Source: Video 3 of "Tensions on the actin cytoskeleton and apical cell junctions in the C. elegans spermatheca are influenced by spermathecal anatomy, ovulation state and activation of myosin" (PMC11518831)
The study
The authors use a femtosecond laser to cut basal actin fibers or apical cell junctions in the spermatheca, the contractile tube of 24 smooth muscle-like cells where C. elegans oocytes are fertilized. They film the cut structures and compare control animals with animals depleted by RNAi of contractility regulators.

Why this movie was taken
It belongs to the apical junction experiments. Green is AJM-1::GFP, which labels the apical junctions on the inner, lumen-facing side of the cells. Junctions running parallel or perpendicular to the spermatheca's long axis were cut in separate cells. The file has no caption: from the order of citation it is probably a parallel cut in a control (empty vector) RNAi animal with an occupied spermatheca, but orientation and treatment are not confirmed. Single panel, 31 frames. Cut structures were followed for up to 30 s; the frame interval, exact moment of the cut and scale are not stated, and no clock or scale bar is visible in the frames supplied.

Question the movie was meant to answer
Is the apical junction under mechanical tension, as judged by what its cut ends and the neighboring junctions do after the cut?

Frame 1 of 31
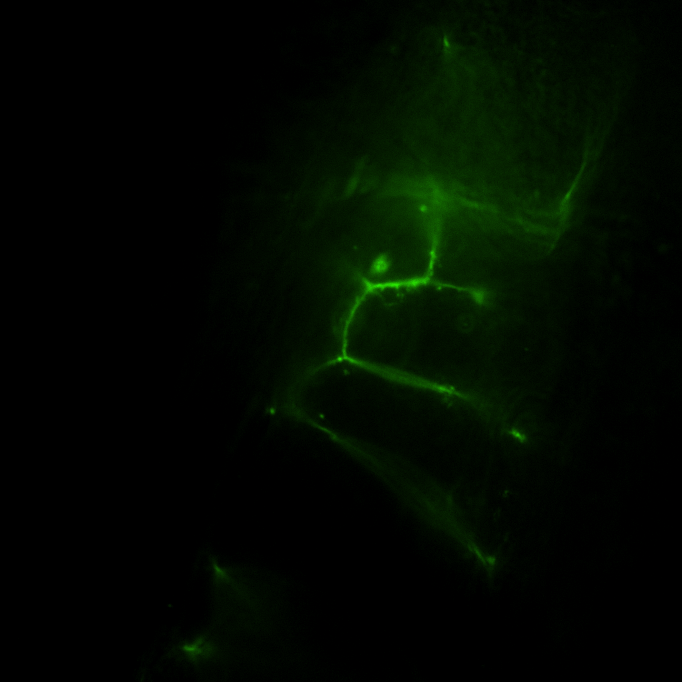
The spermatheca is a tube of 24 contractile cells that an incoming oocyte stretches open and that later squeezes the fertilized egg into the uterus. Its cells hold together through belts of apical junction facing the lumen. In C. elegans epithelia, AJM-1 sits with DLG-1 just basal to the cadherin-catenin complex, which links to actin, so AJM-1::GFP marks where the belt runs but does not report force. Actomyosin pulling within cells and an egg pressing from inside could both load these belts. The cut tests that: a tense junction should spring apart and its neighbors shift, whereas a slack one should part with little movement.

For now the cells appear joined, with AJM-1 tracing unbroken borders that meet at three-way vertices around large, polygonal apical faces. Such broad faces fit cells stretched over an embryo, although no embryo is visible here. Some borders are nearly straight and others bow, perhaps because neighboring cells pull or press unequally, or because the wall curves; shape alone cannot settle tension. Borders that blur or fade probably leave the focal plane as the tube curves, so a faded end is not evidence of a break. Small AJM-1 puncta beside the belts may be junction fragments or internalized material. I see no clear cut yet.

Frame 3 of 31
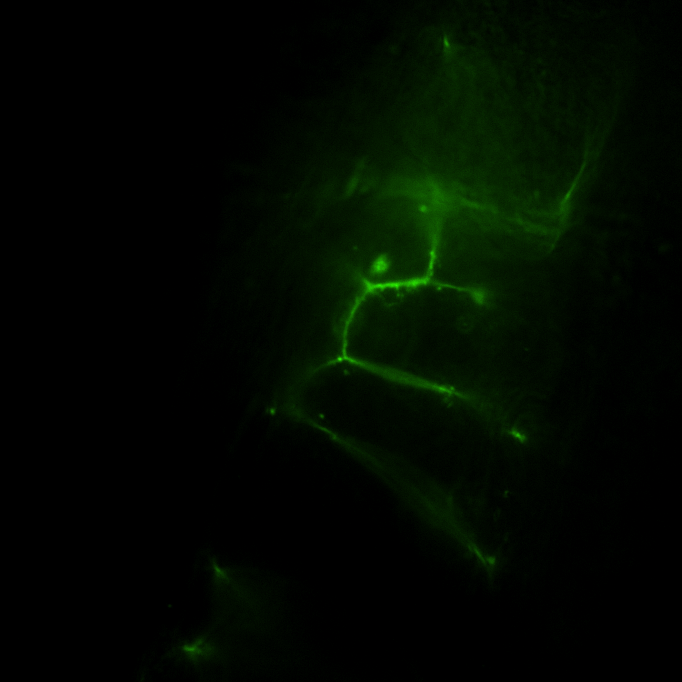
The junction network holds still over these frames: the three-way vertices keep their positions, the curved border keeps its bow, and the AJM-1 belts stay continuous where they are in focus, so I still see no cut. Even the puncta beside the belts stay in place, so they are probably attached to the cortex or moving too slowly to register here.

Stillness does not mean the junctions are slack. A belt pulled equally from both ends, with the cells on either side balancing each other, would look just as motionless as an unloaded one. What it does show is that the cells are not visibly contracting or being stretched during this interval, so the forces on each vertex are close to balanced. That gives a steady baseline: a sudden shift of vertices or borders later would be easier to attribute to the cut than to the tube's own squeezing.

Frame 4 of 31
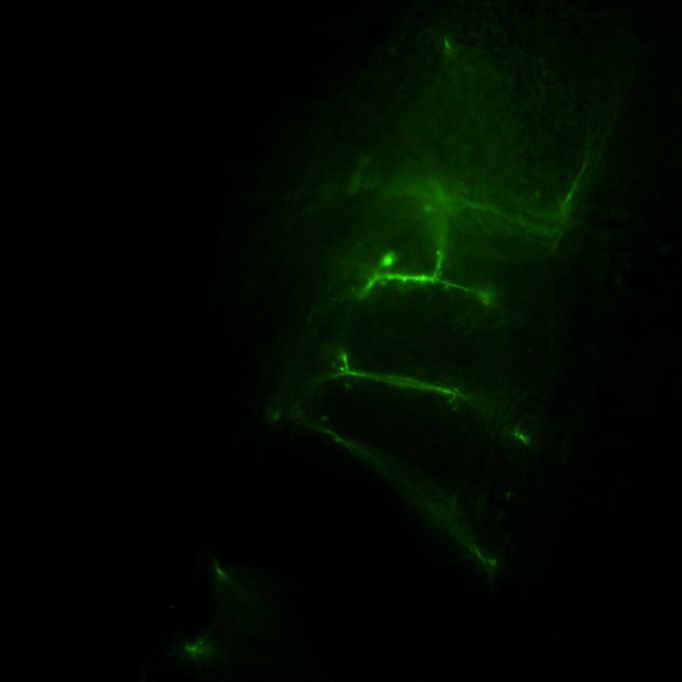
The curved junction has been severed, and its two ends have sprung apart, so this border was carrying tension. AJM-1 now stops at a short stub on each of the border's two vertices. Within one frame interval the distance between those vertices has grown by about a quarter of the border's intact length, which bleaching alone could not do.

The neighboring junctions show the lost pull. The lower vertex moves farther, and its two remaining belts swing toward a straighter line, as expected when one arm of a three-way force balance is removed. On the other side, the attached belt not only tilts away from the wound but slides along its own length, carrying both its vertices and a nearby AJM-1 patch sideways, so its far end was probably pulling too. Other junctions shift less the farther they lie from the cut, so the released force is absorbed mostly locally. The patch sharpens to about half its area without losing total signal, so the upper side probably also moved in depth and the measured recoil is a projection.

Cortical actomyosin probably supplied much of this tension, but stretch from an egg inside could contribute; this cut cannot separate them. The stubs may be shortening too, though ablated or bleached AJM-1 could also explain some missing length.

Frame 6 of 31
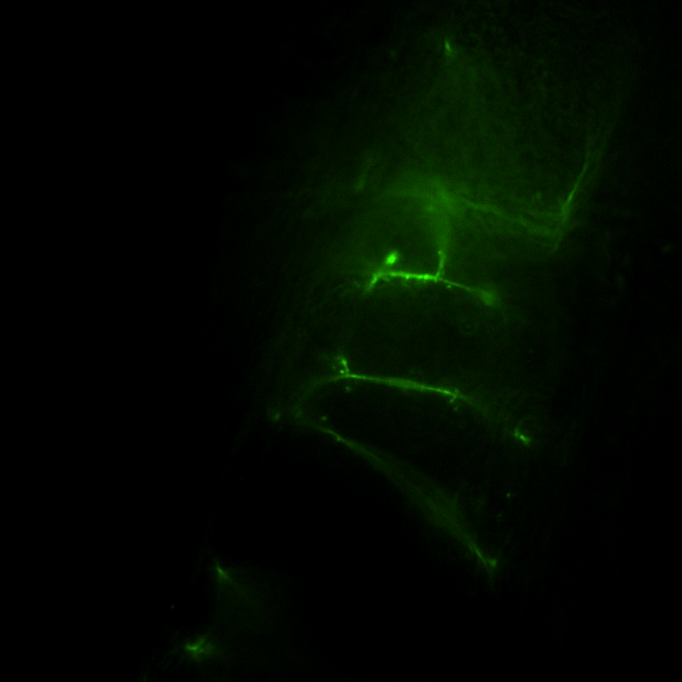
The cut junction is still relaxing, but much more slowly than in the initial snap. The two severed ends draw a little farther apart: the upper vertex, its AJM-1 patch and its attached borders shift together, mostly sideways along their belt, while the lower vertex sinks away from the gap. Together they add about 6% of the border's intact length, against about a quarter in the snap, and some two-thirds of that comes in the first frame of the interval. More distant vertices move less, and the tissue above the wound drifts slightly toward it, opposite to the upper vertex's retreat. The opening is therefore local recoil, not a shift of the whole tube, although the surrounding wall is not perfectly still.

A fast jump followed by a slowing creep is typical of viscoelastic tissue: stored tension is released at once, then drag from the cortex and resistance from neighboring belts probably slow the rest. The lower stub also looks shorter and more punctate, perhaps because its AJM-1 belt is retracting or crumpling once unloaded, although a focus change could contribute. AJM-1 has not reappeared across the gap, so I see no sign of repair.

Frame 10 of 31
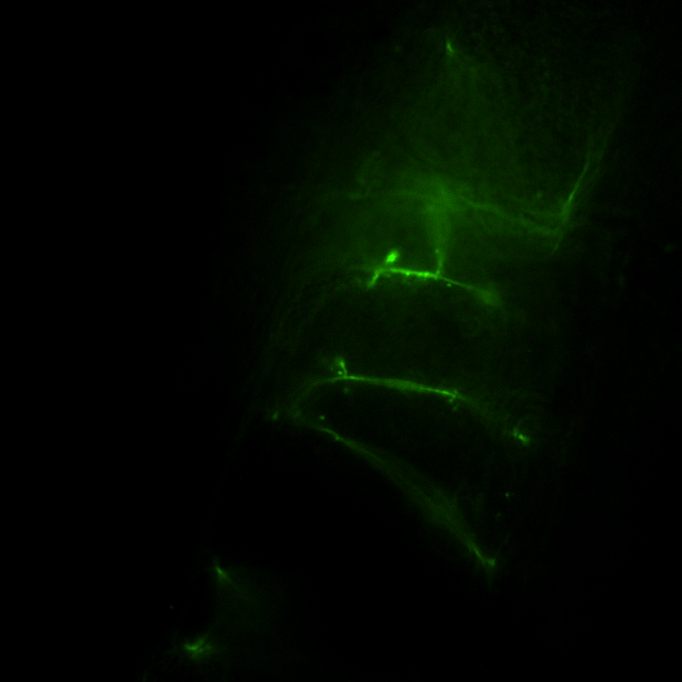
The cut junction is still relaxing, but only as a slow creep. Its upper vertex is pulled slightly farther from the wound with the adjoining belt, while the lower vertex eases a little the other way, so the gap widens by much less than in the first snap. The end of the upper belt nearest the cut shifts more than its far end, so the belt tilts rather than simply moving with the tube.

At the lower vertex, the two intact belts now run through it more smoothly, as expected if they are settling into a two-way balance without the lost arm. Drag from the cortex and tension in the neighbors probably bring the recoil toward a new equilibrium.

AJM-1 still does not bridge the gap, and the stubs persist, so rapid resealing is not evident. A faint border above the wound becomes clearer, perhaps because relaxation or slight tissue movement brings it into focus; it is not evidence of new junction assembly.

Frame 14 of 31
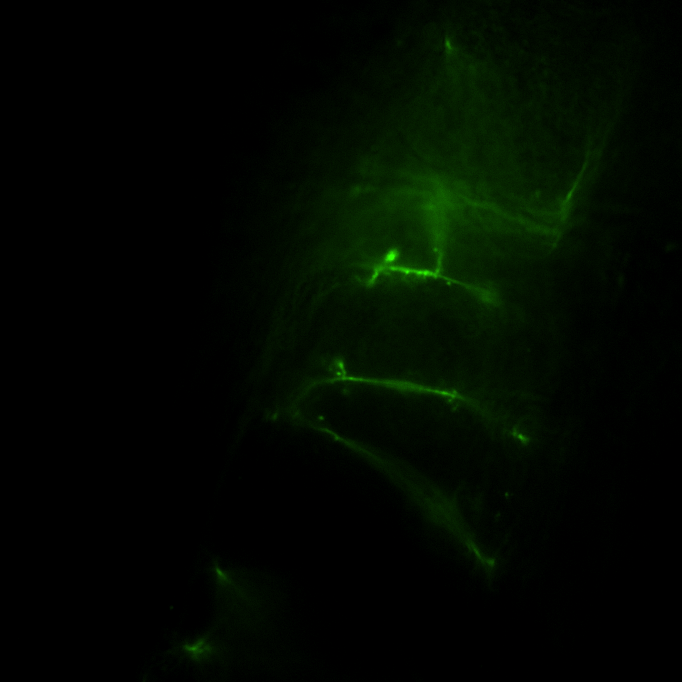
The released junction is still settling: its two ends creep apart by only a little more, about 2 to 3% of the border's intact length, with the upper vertex and its AJM-1 patch edging away from the wound and the lower vertex easing the opposite way. The neighboring belts keep almost the same angles, so the remaining pulls are close to a new balance and most of the stored tension was spent in the first snap.

The tissue above the wound now moves away from the gap too, including the faint border and its outer corner, by about as much as the upper vertex does. Part of that vertex's late movement may therefore be carried by a slow shift of the surrounding wall rather than by recoil. Below the wound, the lower vertex moves relative to its nearest puncta, so some local relaxation continues there. The faint border's changing blur makes a tilt or focus change hard to exclude, so I would not read its movement as active contraction.

AJM-1 still does not span the gap, and both stubs persist with little change in length. The ends are therefore neither rejoining nor being visibly drawn together.

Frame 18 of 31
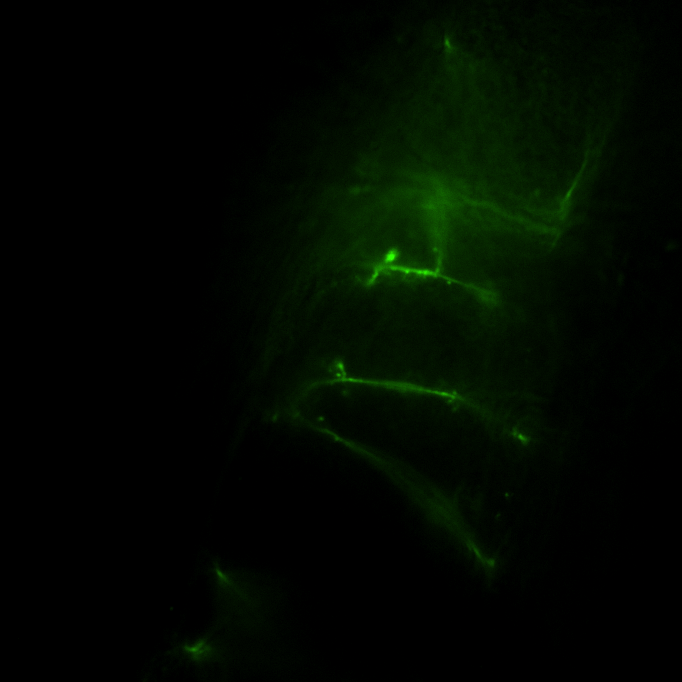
The cells around the wound are close to a new force balance but have not reached it. The upper vertex, its AJM-1 patch and the adjoining belt nearly hold position, while the lower vertex keeps easing away from the gap and adds almost 2% of the border's intact length to the opening. The nearby lower belt and puncta move the same way by somewhat less, so this is partly a shift of the lower wall and partly continued local relaxation. The neighboring belts keep their angles, so their pull is now mostly matched by resistance from the surrounding cells, probably through their cortex and remaining junctions.

The tissue above the wound, including the faint border's outer corner, still drifts slowly away from it. A sustained movement of this kind fits gradual settling or lengthening of the tube wall better than a brief twitch, but the movie does not show what drives it.

The severed ends stay apart without springing back, and AJM-1 still does not cross the gap. The short stubs remain at both vertices, so there is no sign of the junction being rebuilt or of the wound being drawn closed. Repair could still begin later, since this stretch is probably only seconds long.

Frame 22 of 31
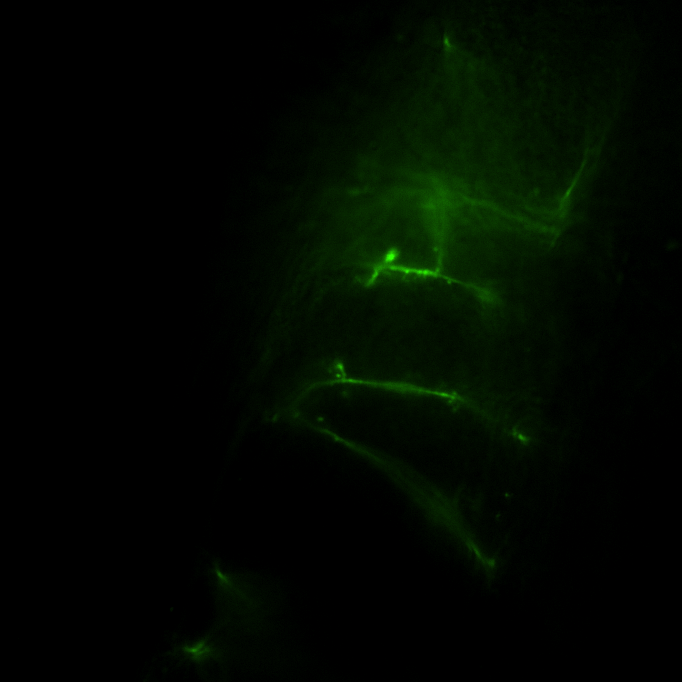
The cells around the wound rearrange only very slowly now. The upper vertex, its stub and the AJM-1 patch nearly hold position, but the lower vertex and its belt still ease away from the gap, adding a little over 1% of the border's intact length. The neighboring belts barely change angle. The remaining belts and the cell cortex therefore almost balance the forces that the cut junction used to help carry, and the cells' basal actin bundles, not labeled here, probably also help hold their shape.

The slow tail adds something to the initial snap. The first recoil speed is usually read as tension relative to friction (PMC6787039), whereas in simple elastic models the final opening reflects tension relative to the stiffness of the surroundings. Because this gap is still widening slightly, a final opening cannot yet be read. The strong slowing suggests elastic resistance, with a slower viscous flow or a gradual movement of the whole wall on top.

AJM-1 still does not bridge the gap, and the ends are not drawing together, so neither resealing nor contractile closure is visible yet.

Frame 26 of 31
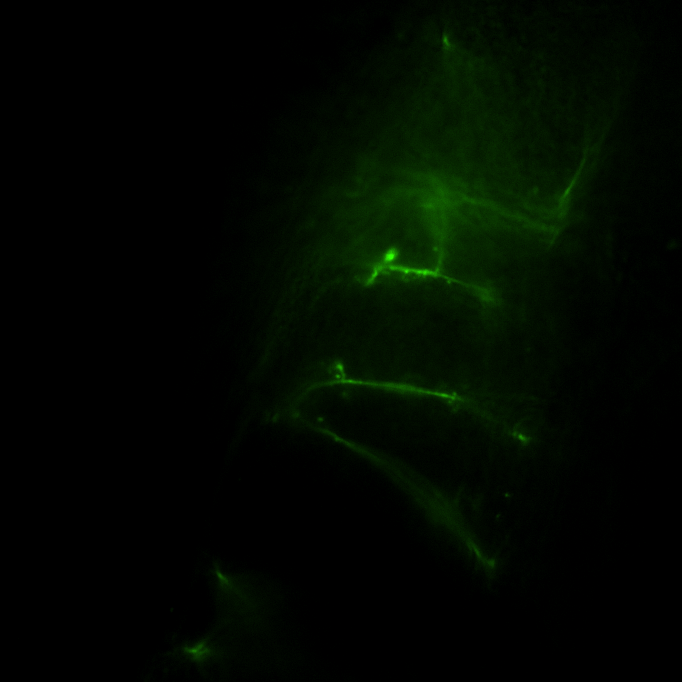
The wounded junction is still opening, though only by about 1% of its intact length over this interval. The upper vertex and its AJM-1 patch stay almost in place, while the lower vertex and its belt move a little farther from the gap. The tissue above the wound, with the faint border, also continues to drift away from it, and the far corner of the network below moves the opposite way. The tube wall in view is therefore lengthening slowly as a whole.

That makes the late widening hard to assign. The lower vertex moves slightly relative to its nearest puncta, which fits continued local flow under the remaining tension, but part of the change is shared with the wall and may come from slow relaxation of the tube or movement of the animal.

Both AJM-1 stubs keep their length and shape, so the cut has not set off progressive unzipping or disassembly of the belt. AJM-1 still does not bridge the gap, and the ends are not drawn back together. Rebuilding a junction probably needs longer than this recording.

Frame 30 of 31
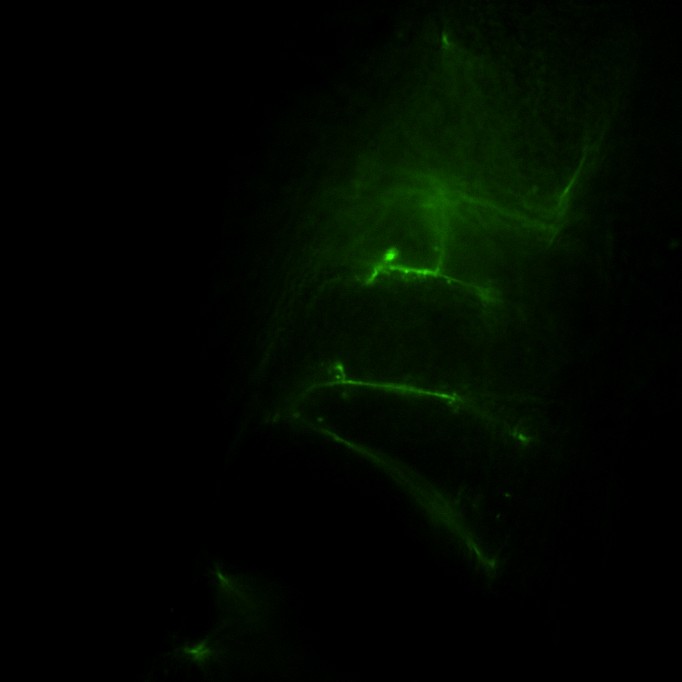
The cut junction network is almost still: the upper vertex, both AJM-1 stubs and the neighboring belt angles barely change, and AJM-1 still does not bridge the gap. The lower vertex and the tissue on both sides continue a very slow drift apart, so the opening grows by about another 1% of the border's intact length. The cells therefore stay close to their new force balance to near the end of the recording, with no contractile closure or repair.

Taken together, the movie answers its question for this one border. The junction was under tension, because its ends sprang apart within a frame of the cut and the connected belts swung and slid with them, whereas the same network had been still beforehand. The slow tail adds little to that conclusion, since the surrounding wall shares part of it. The uncut belts probably remain loaded too, now balanced against one another and the cortex.

What generates the tension stays open. Actomyosin pulling and stretch from an egg inside would both give this recoil, so separating them needs cuts in contractility-depleted or empty spermathecae, and cuts in both orientations.

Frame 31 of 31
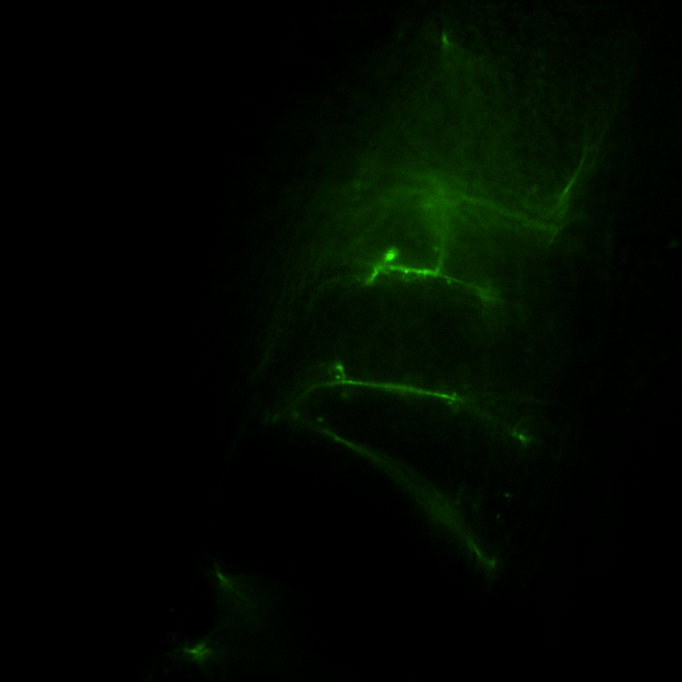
The cells end the recording close to the force balance they approached after the recoil. Both vertices, their AJM-1 stubs and the connected belts stay in place over this last frame, and AJM-1 still does not cross the gap.

The lasting gap fits release of stored tension rather than a brief twitch of the tube, since a passing contraction would probably have let the vertices drift back. The surrounding cells have not pulled the ends together; the opening has slowed greatly, and a single frame is too short to show whether its slow spread has stopped. Whether the cells later rebuild the belt remains unknown, and one cut cannot show whether all apical junctions carry similar tension.

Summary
Spermathecal cells form a contractile tube joined by apical junction belts, which can be loaded by the cells' actomyosin and by stretch from an egg. AJM-1::GFP marks the belts, not force. No clock or frame interval is given, so times are frame numbers.

Through frame 3 the network stayed still, with forces near balance. By frame 4 one curved border was severed and its two vertices had sprung apart by about a quarter of its intact length, more than half of the whole opening. At the lower vertex the two intact belts became a smoother curve, as expected when one of three pulls is lost; the upper belt tilted and slid along its own length. Relaxation then slowed through frames 6–14, probably limited by cortical drag and the resistance of surrounding cells. The opening never quite stopped: from frame 14 to 30 it widened slowly and almost steadily, mostly by movement of the lower side. Over the same frames the tissue above the wound drifted away from it and the far corner below moved the other way, so part of this tail is shared by the whole wall. Through frame 31 AJM-1 never bridged the gap, and the cells showed no repair or contractile closure.

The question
Yes, this junction was under tension, and the movie shows that clearly for one border. Frames 1–3 give a still baseline. Frame 4 shows the snap, and frames 6–14 the decelerating recoil. By the end the vertices are about 1.45 times as far apart as before, which bleaching cannot explain. The opening lasts to frame 31, arguing against a brief push from a laser-induced bubble.

The wider question is only partly answered. One cut, with unconfirmed orientation and treatment, cannot show whether all junctions are tense, how large the tension is, or whether actomyosin or an egg supplies it. Damage to the adjacent cortex may also contribute, and movement in depth is not measured.

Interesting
1. The AJM-1 patch near the upper vertex looks broad and ring-like through frame 3, but by frame 4 it covers about half the area, with its total signal unchanged. It may be tethered to the junction, or a membrane fold reshaped by recoil. The shared movement is certain, but the compaction could well be refocusing as the wall moves in depth. Fast z-stacks with a membrane marker would test this.

2. The lower vertex keeps easing away after the upper one has nearly stopped (frames 14–30), partly relative to its nearest puncta. The two sides may differ in stiffness or viscosity. The wall in view also lengthens by about 2% from frame 8 to the end, after a small early shortening, so slow tube movement contributes. The creep is clear; its cause is uncertain. Tracking fiducial marks across many cuts, with uncut controls, would separate these.

3. Both stubs keep their AJM-1 and do not unzip further, after the lower one shortens slightly in the first frames. The belt may be anchored along its length, so damage stays local. Their persistence is clear, but the anchoring is a guess. Repeating cuts after partial depletion of HMP-1/α-catenin or DLG-1, with longer imaging, would test it.

